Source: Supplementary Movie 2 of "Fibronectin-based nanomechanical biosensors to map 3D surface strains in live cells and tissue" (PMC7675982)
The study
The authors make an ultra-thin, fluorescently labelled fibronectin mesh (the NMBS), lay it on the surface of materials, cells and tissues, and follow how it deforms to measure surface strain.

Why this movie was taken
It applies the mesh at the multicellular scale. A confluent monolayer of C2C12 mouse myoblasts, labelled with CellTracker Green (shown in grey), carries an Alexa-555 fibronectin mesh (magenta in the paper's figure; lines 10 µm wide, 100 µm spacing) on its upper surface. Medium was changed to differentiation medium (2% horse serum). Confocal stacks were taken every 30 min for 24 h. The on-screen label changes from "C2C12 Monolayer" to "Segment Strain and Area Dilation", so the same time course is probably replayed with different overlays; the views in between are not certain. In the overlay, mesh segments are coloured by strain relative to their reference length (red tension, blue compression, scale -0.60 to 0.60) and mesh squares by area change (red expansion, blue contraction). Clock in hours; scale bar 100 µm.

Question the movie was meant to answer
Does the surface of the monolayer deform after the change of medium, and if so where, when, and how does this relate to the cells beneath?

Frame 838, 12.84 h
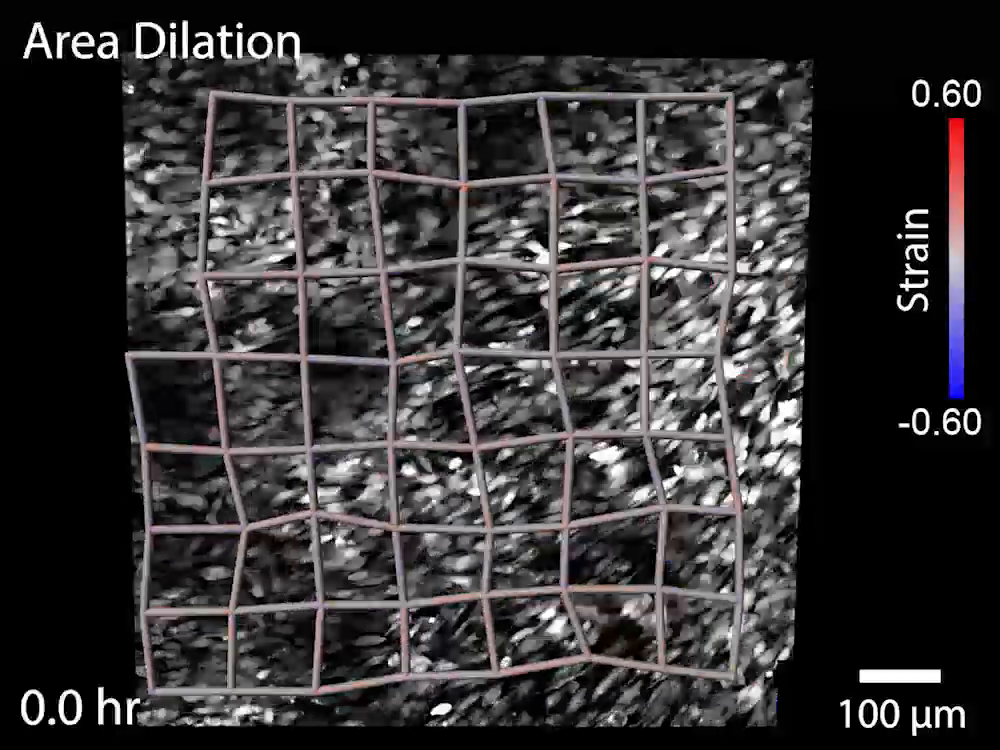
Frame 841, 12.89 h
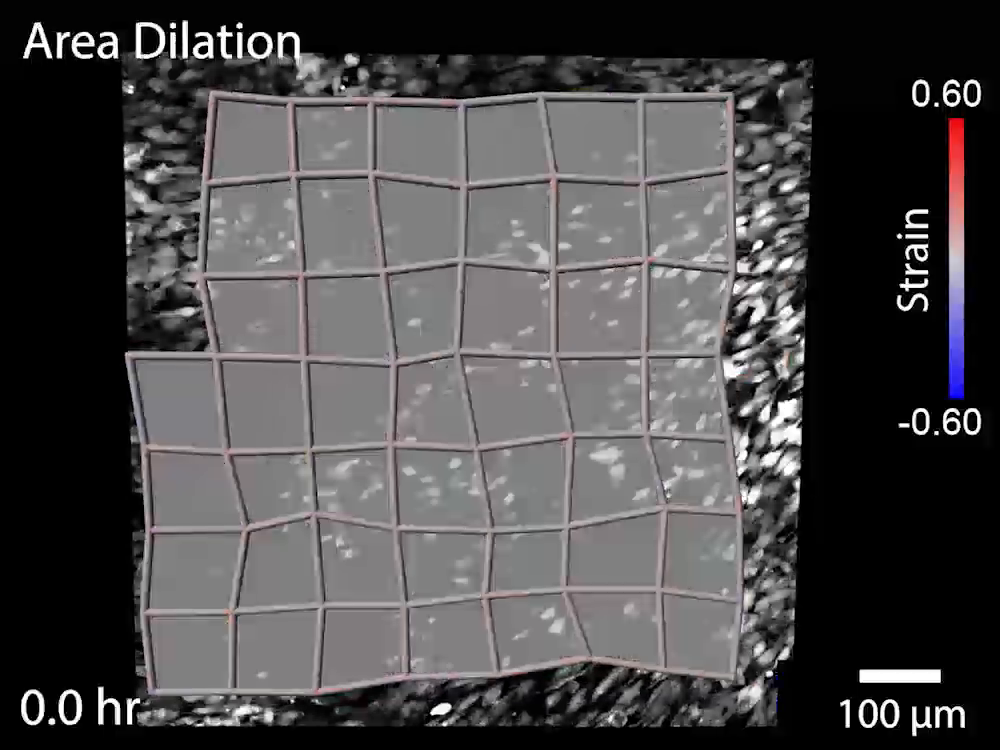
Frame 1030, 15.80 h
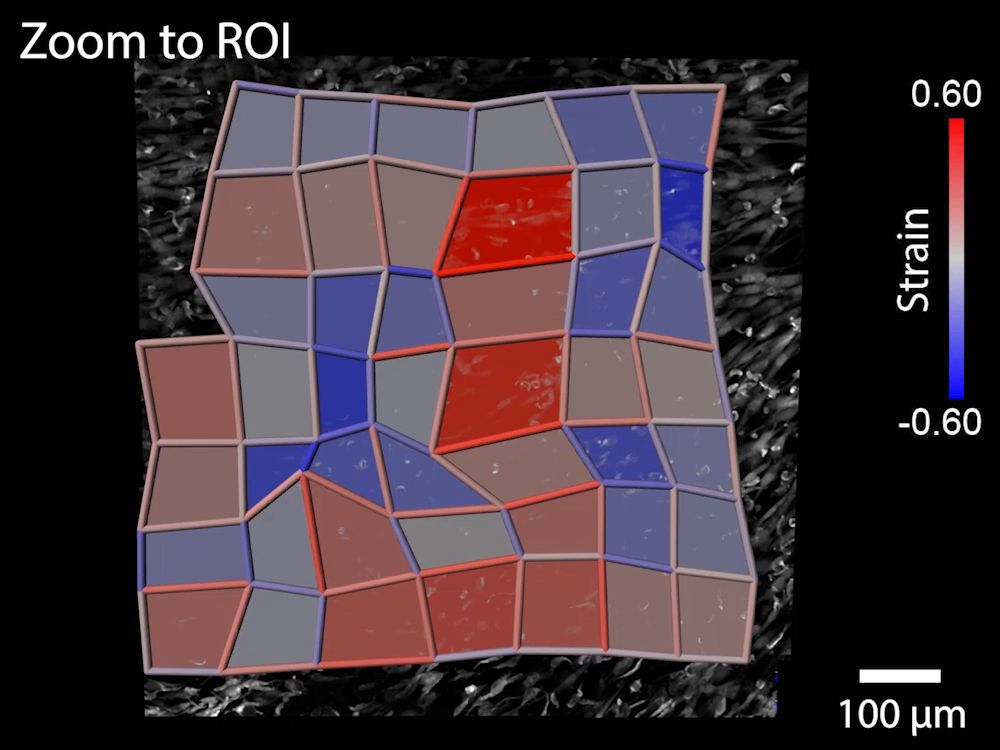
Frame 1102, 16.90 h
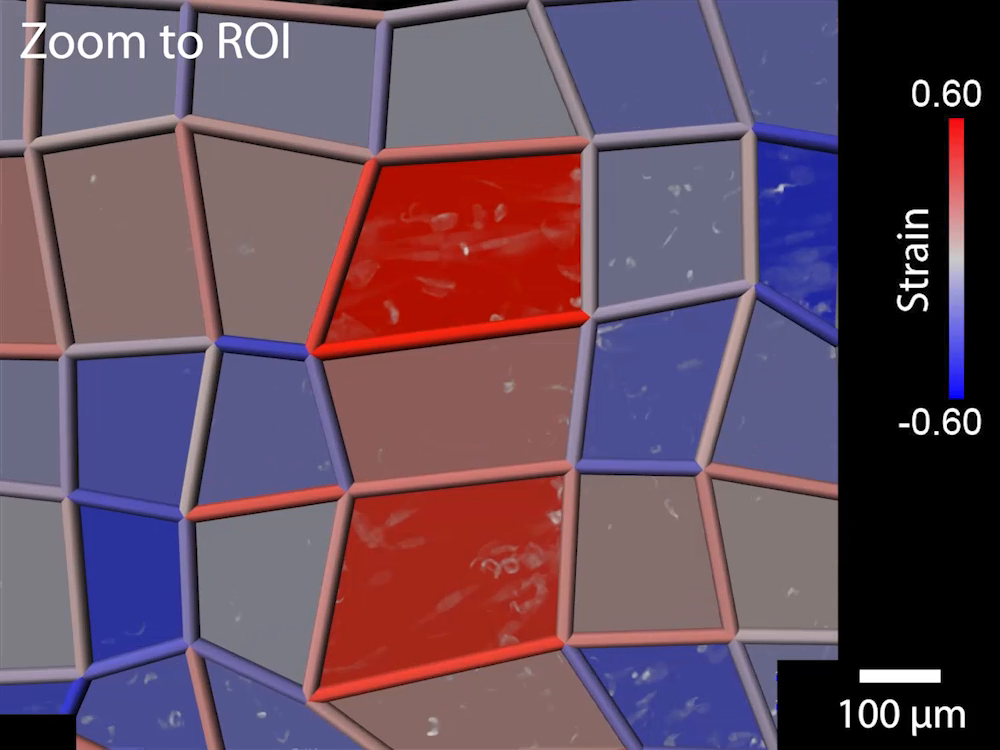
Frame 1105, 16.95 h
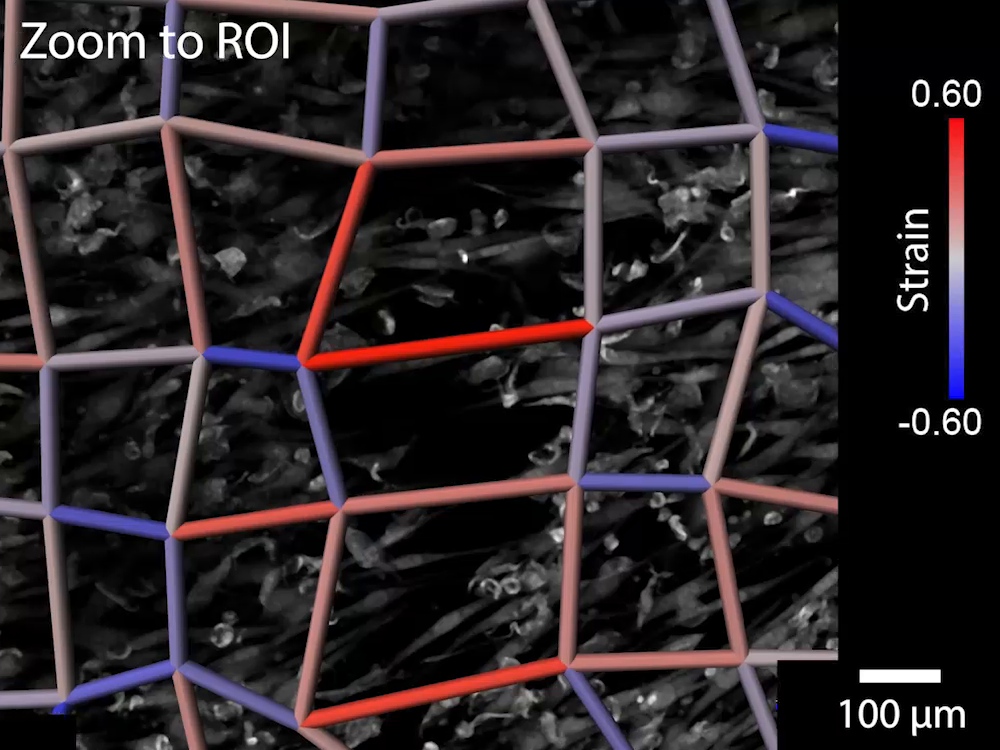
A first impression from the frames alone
A row-wide shear band forms between about 8 and 15 h, with lower cells shifted along the cell axis relative to upper ones. Seen in frames: the segments crossing this row are nearly upright at 0 h, begin to tilt by 8-9 h, and at 14-15 h several adjacent columns all lean the same way, with lower crossings displaced toward the right flank by a sizeable fraction of a mesh spacing. The right-hand segments are less tilted at 20-23 h. The raw fibronectin view also shows larger crossing offset at 16 h than at 10.5 h, so the overlay alone does not create it. Shear barely changes area, so the area map underreports it. Inference: neighbouring files may slide collectively past one another over several hundred micrometres, with partial recoil or counterflow later. Opposing streams are known in some aligned spindle-cell layers.

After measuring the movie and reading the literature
Neighbouring muscle-cell files slide past each other
In one patch of a sheet of young mouse muscle cells, most cells on one side moved along their length one way and most on the other side the opposite way for about three hours, shearing the mesh on top with little change in its area.

What could not be tested comes first: there is one C2C12 culture, and the z-stacks are not available, so layers sliding over one another cannot be excluded.

The myoblasts in this part of the sheet lie about 30° up to the right. The first reader saw a row of mesh patches lean over between 8 and 15 h and proposed that files of cells slide past one another. The lean is real but smaller than described, and the mechanism is supported for part of it.

I fitted the mesh crossings at all 47 time points. At 15 h four of seven columns lean by 0.24-0.66 of a spacing, strongly in two; two columns lean slightly the other way. No other three-column run is as strong (p=0.004 at 15 h), but at 8 h the row does not stand out. The raw fibronectin agrees with the overlay, except that one strand in column 4 fades after about 13 h.

One patch of five examined is close to a pure simple shear: principal values 0.89 and 0.03, area up 9%. It slips along 32±3°, against a cell axis of 34°. An area map would nearly miss it. Both row neighbours also shrink.

Do the cells move too? At 12-15 h, 8 of 14 tracked features on the upper side moved down-left and 15 of 21 on the lower side up-right (p=0.001). Line profiles change sign across the patch, and four of five velocimetry windows agree; the smallest gave the reverse. At 8-12 h only the lower side moved consistently, and at 15-19 h there was no difference. The right-hand patch showed no significant slip until 15-19 h, when it reversed, matching the relaxation of that flank. Cells account for about half to two thirds of the mesh movement at best.

So opposite sliding is seen for about three hours in one patch; earlier shear is a speed difference. It is not unique: another patch in this field slipped in the other sense at 12-15 h (p=1e-5). The upper cells withdraw while the patch above opens and thins, so gap opening may drive that side. The cause is untested, and column 4's lasting tilt speaks against general recoil.

The paper draws the tilted row and displacement arrows (Supplementary Fig. 5) without describing shear in this sheet in the passages read. Antiparallel streams with sheared borders are known in grooved endothelium (PMC9120158), and antiparallel stacked layers in C2C12 (PMC10019763). This is a modest new case of a known kind.

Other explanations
1. Gap opening with its lower-left edge withdrawing (0.45 as main driver of the upper side; compatible with sliding). For: the patch above expands and its bright-cell fraction falls from 0.60 to 0.42 as crossing (4,4) moves down-left; the upper counter-motion is confined to 12-15 h. Against as a full account: lower-side cells move up-right from 8 h (13 of 18).

2. Ordinary heterogeneous cell streaming in which this row is just the largest example (0.5; compatible). For: patch (2,5) shows opposing motion of the other sense at 12-15 h (upper 16 of 17 up-right, lower 7 of 19 down-left and 4 up-right, p=1e-5); large single-column tilts elsewhere. Against: largest three-column run in the map.

3. Only fibronectin slips (0.1 as part). For: mesh moves more than cells. Against: cells move oppositely at 12-15 h.

4. Mis-tracked crossing or broken strand (0.1 for column 4 after about 13 h; <0.05 for column 5). For: the 44-54 strand fades. Against: column 5's strand is intact.

5. Stage drift or stitching (<0.03). Against: after the first interval the median cell step stays below 2 px; columns in one row lean oppositely.

6. Stacked layers sliding (0.1; not excluded). Known in C2C12 multilayers (PMC10019763). No z-stack to test it.

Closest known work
Nearest: PMC9120158 (opened, passages). HUVEC sheets on microgrooves form antiparallel streams 100-150 µm wide with high shear at stream borders. Same: opposite motion along the cell axis with shear between. Differs: endothelium, imposed grooves, periodic and persistent, no surface mesh. Left as new: a local, hours-long case in one unpatterned C2C12 field, read out as mesh strain.

PMC10019763 (opened, passages): C2C12 as a contractile active nematic; stacked layers migrate antiparallel one over the other. Differs: sliding between layers at defects, not side by side.

PMC13594122 (opened, passages): primary myoblasts as an active nematic during fusion, with flows and strain rates at defects. Differs: no in-sheet slip or laid-on mesh in the passages read.

PMC11459176 (abstract only): model with shear-aligning flows.

PMC6074630, spontaneous shear flow in confined cellular nematics (not available; title from a reference list): a lead only.

PMC7675982: source paper, opened.

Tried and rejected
Row-wide band: rejected (4 of 7 columns). General recoil: rejected for column 4. Onset at 8 h: too late. Steady opposite motion over 8-15 h: not supported by feature tracks, only at 12-15 h. This row as the only slip site: rejected, patch (2,5) also slips, in the other sense. Drift, overlay error and bleed-through: checked, rejected as main cause. Velocimetry with a 12 px half-window gave reversed signs and counts against, although features there are about as small as the noise-limited window (inference). Cell-density change is a brightness proxy only.

